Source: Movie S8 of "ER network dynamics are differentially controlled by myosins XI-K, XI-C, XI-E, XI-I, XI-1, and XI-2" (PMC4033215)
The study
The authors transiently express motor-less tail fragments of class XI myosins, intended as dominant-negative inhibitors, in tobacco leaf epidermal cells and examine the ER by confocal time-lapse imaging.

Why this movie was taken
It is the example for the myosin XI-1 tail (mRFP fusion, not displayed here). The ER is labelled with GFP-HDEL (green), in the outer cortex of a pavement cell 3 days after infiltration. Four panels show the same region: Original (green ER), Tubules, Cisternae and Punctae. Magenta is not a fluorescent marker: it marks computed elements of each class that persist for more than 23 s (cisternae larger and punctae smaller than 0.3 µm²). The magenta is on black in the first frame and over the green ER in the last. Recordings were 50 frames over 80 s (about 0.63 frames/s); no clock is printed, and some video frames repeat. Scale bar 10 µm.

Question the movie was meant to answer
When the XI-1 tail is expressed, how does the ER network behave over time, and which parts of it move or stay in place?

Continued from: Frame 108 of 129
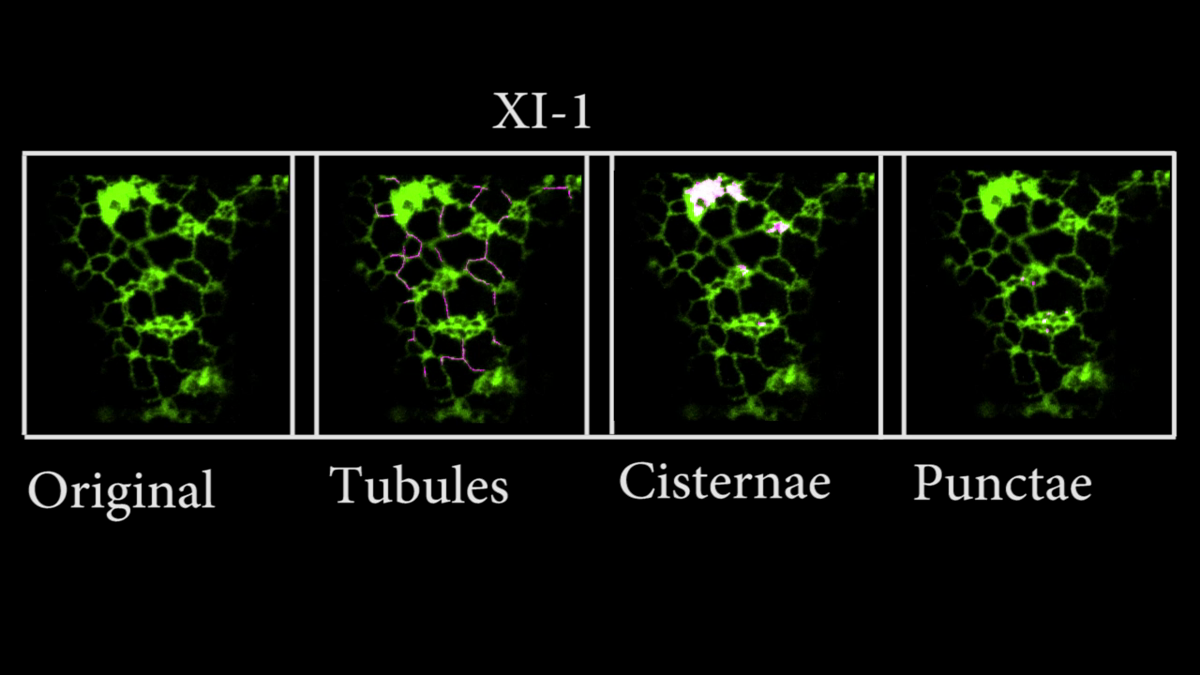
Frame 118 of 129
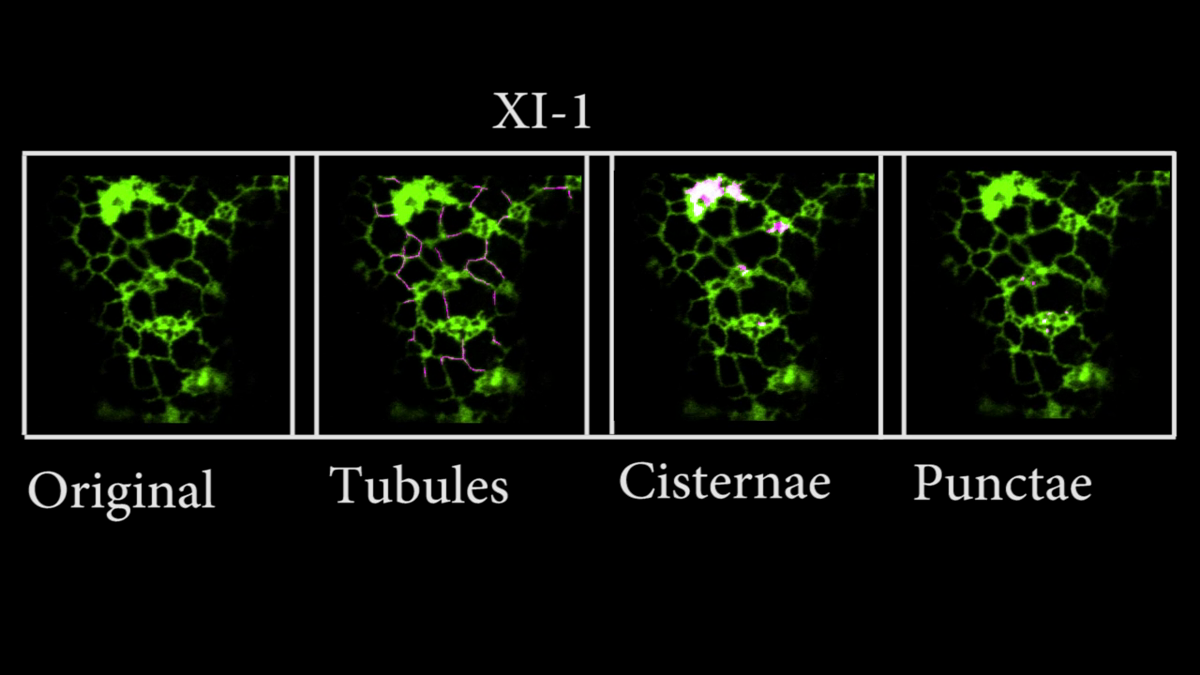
The ER keeps most of its polygon framework while membrane is redistributed among the central and lower perforated patches and the strands linking them. The central patch opens from a compact mesh into finer tubules around wider pores, and a small, round-tipped tubule appears briefly beside its arm without joining a neighbour. This could be a failed extension, though a tubule crossing the focal plane would look similar.

The paired strands below the central patch's lower arm stay side by side, fan apart into separate tubules near the lower patch, and then look more compact again. Reversible zippering, without complete fusion along their length, fits this better than absorption of one strand into the other. The lower patch keeps its elongated form and attachments as its pores shift, and a short projection becomes clearer at its outer corner.

The large cisterna retains its tapered lobe, so that extension was not flicker. Its opposite arm also lengthens, by about half a micrometre, toward the smaller cisterna, and its pore becomes less distinct late on. Tension or residual myosin–actin pulling could drive these local movements. With the XI-1 tail expressed, remodelling remains mostly short-range, but without a control in view the degree of inhibition is unknown.

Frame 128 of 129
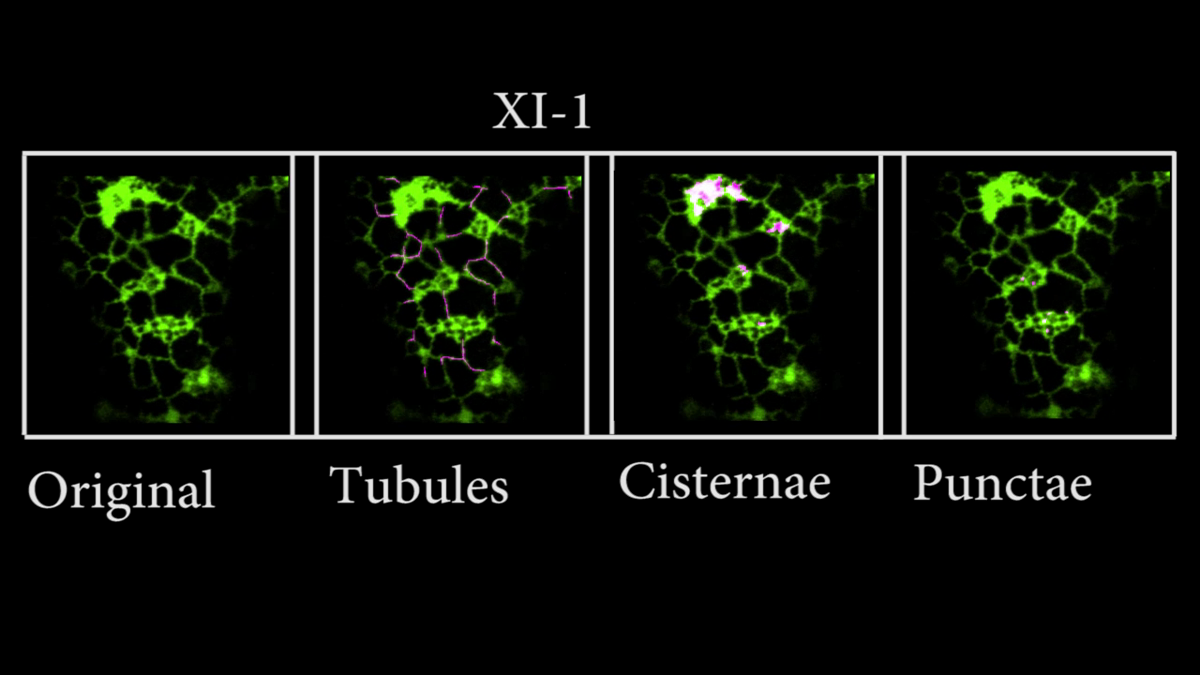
The ER ends the recording still trading sheet for mesh inside a framework that has mostly held. The central patch first gathers membrane into a thicker lower arm, then opens into a cluster of tiny polygons, while the arm splits into a narrow loop. Below it, the paired strands draw together again, with tiny gaps left near the lower patch. That repeated splitting supports strands zippering reversibly rather than fusing completely. The smaller cisterna's pores open and then partly fill, and the lower patch rearranges its pores without losing its elongated form or attachments. Its projection at the outer corner persists but makes no new connection.

The large cisterna keeps its tapered lobe, while its single pore breaks into smaller, fainter perforations and partly fills, so that opening is reversible too.

Overall, with the XI-1 tail expressed, most of the polygon framework and the cisterna core persist, whereas small sheets, pores and sheet margins remain mobile. The study's control cell, recorded the same way, rearranges far more: images about 23 s apart correlate at 0.44 there and 0.84 here. Reduced myosin pulling would fit this, with tension, curvature or residual motors probably driving the local changes, although one cell of each kind cannot settle it.

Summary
The cortical ER is one connected membrane system in which narrow tubules form polygons and feed into flatter, often perforated, sheets. In plant cells generally, class XI myosins on actin drive much of its remodelling. With the XI-1 tail expressed, this network kept most of its framework through the recording. The first image is held until frame 33; from there each two frames add one image, about 1.6 s, so frame 128 is about 78 s.

From frames 34 to 66, pores in the perforated patches changed places without a lasting change in open area, the central patch's lower arm split into two strands, and membrane thickened along one side of the elongated polygon. The lower patch tilted, and from about frame 76 to the early nineties it lengthened inward; it kept that form to the end. By frame 98 a clear pore had formed in the large cisterna, whose lower tip had slowly withdrawn by about 1 µm. By frame 108 the tip had extended again, in about 8 s, and a loop had shot more than 2 µm from the lower patch and docked as a second strand. By frame 128 the central patch was a cluster of tiny polygons. Membrane tension, curvature or residual myosin pulling could drive these changes.

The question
The ER stays connected and mostly in place, but it is not frozen. Most polygons and junctions, many tubule segments and the large cisterna's core remain recognisable from frame 44 to frame 128. The perforated patches, pores, sheet margins and the strands between the patches move: compare frames 44 and 90 for the lower patch, 80 and 98 for the cisterna's pore, 98 and 108 for its lobe and the loop. No long-range tubule sliding was evident.

The study's control cell (Movie S1) differs strongly. Its images about 23 s apart correlate at 0.44, against 0.84 here, and its maps hold about one-ninth the persistent tubule area and one-thirtieth the persistent cisterna area, with a similar area of punctae. That fits a slowed network, as does other work: latrunculin B increases ER persistence (PMC6395764), and a later paper links persistent cisternae to interference with several myosins, including XI-1 (PMC5853952). With one cell per condition, the size of the effect remains uncertain. Movie S9 shows this same cell with a dim tail signal, so the motion left here might reflect incomplete inhibition, although that movie's caption reports similar dynamics at a higher level. The maps place persistence over 23 s but do not prove anchoring.

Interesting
Mapped punctae cluster in or beside perforated patches, and their total area hardly differs from the control while tubules and cisternae differ greatly. They could be ER–plasma membrane contacts that do not depend on myosin, or merely sheet remnants classed by size. I have low confidence in anchoring. Imaging GFP-HDEL with VAP27 or NET3C, and tracking punctae against patch movement, would test it.

Sheet pores open and close while patch attachments hold and total open area stays about constant, suggesting a balance between sheet and tubule curvature. I am fairly confident of the exchange at patch scale, less so for individual pores. Super-resolution imaging with altered reticulon or Lunapark levels, with and without latrunculin B, would separate curvature from actin-based pulling.

The loop that docked beside the tubule below the central patch's arm stayed visible as a parallel strand, fanned out and closed up again. Tubules may zipper without completing fusion. My confidence is moderate, since focus shifts could mimic parts of this. Fast volumetric super-resolution imaging would show whether strands stay separate, and perturbing the fusion GTPase RHD3 would test whether fusion is limiting. The loop's speed, about a micrometre per second, also hints that some motors still work; latrunculin B should abolish such extensions if so.

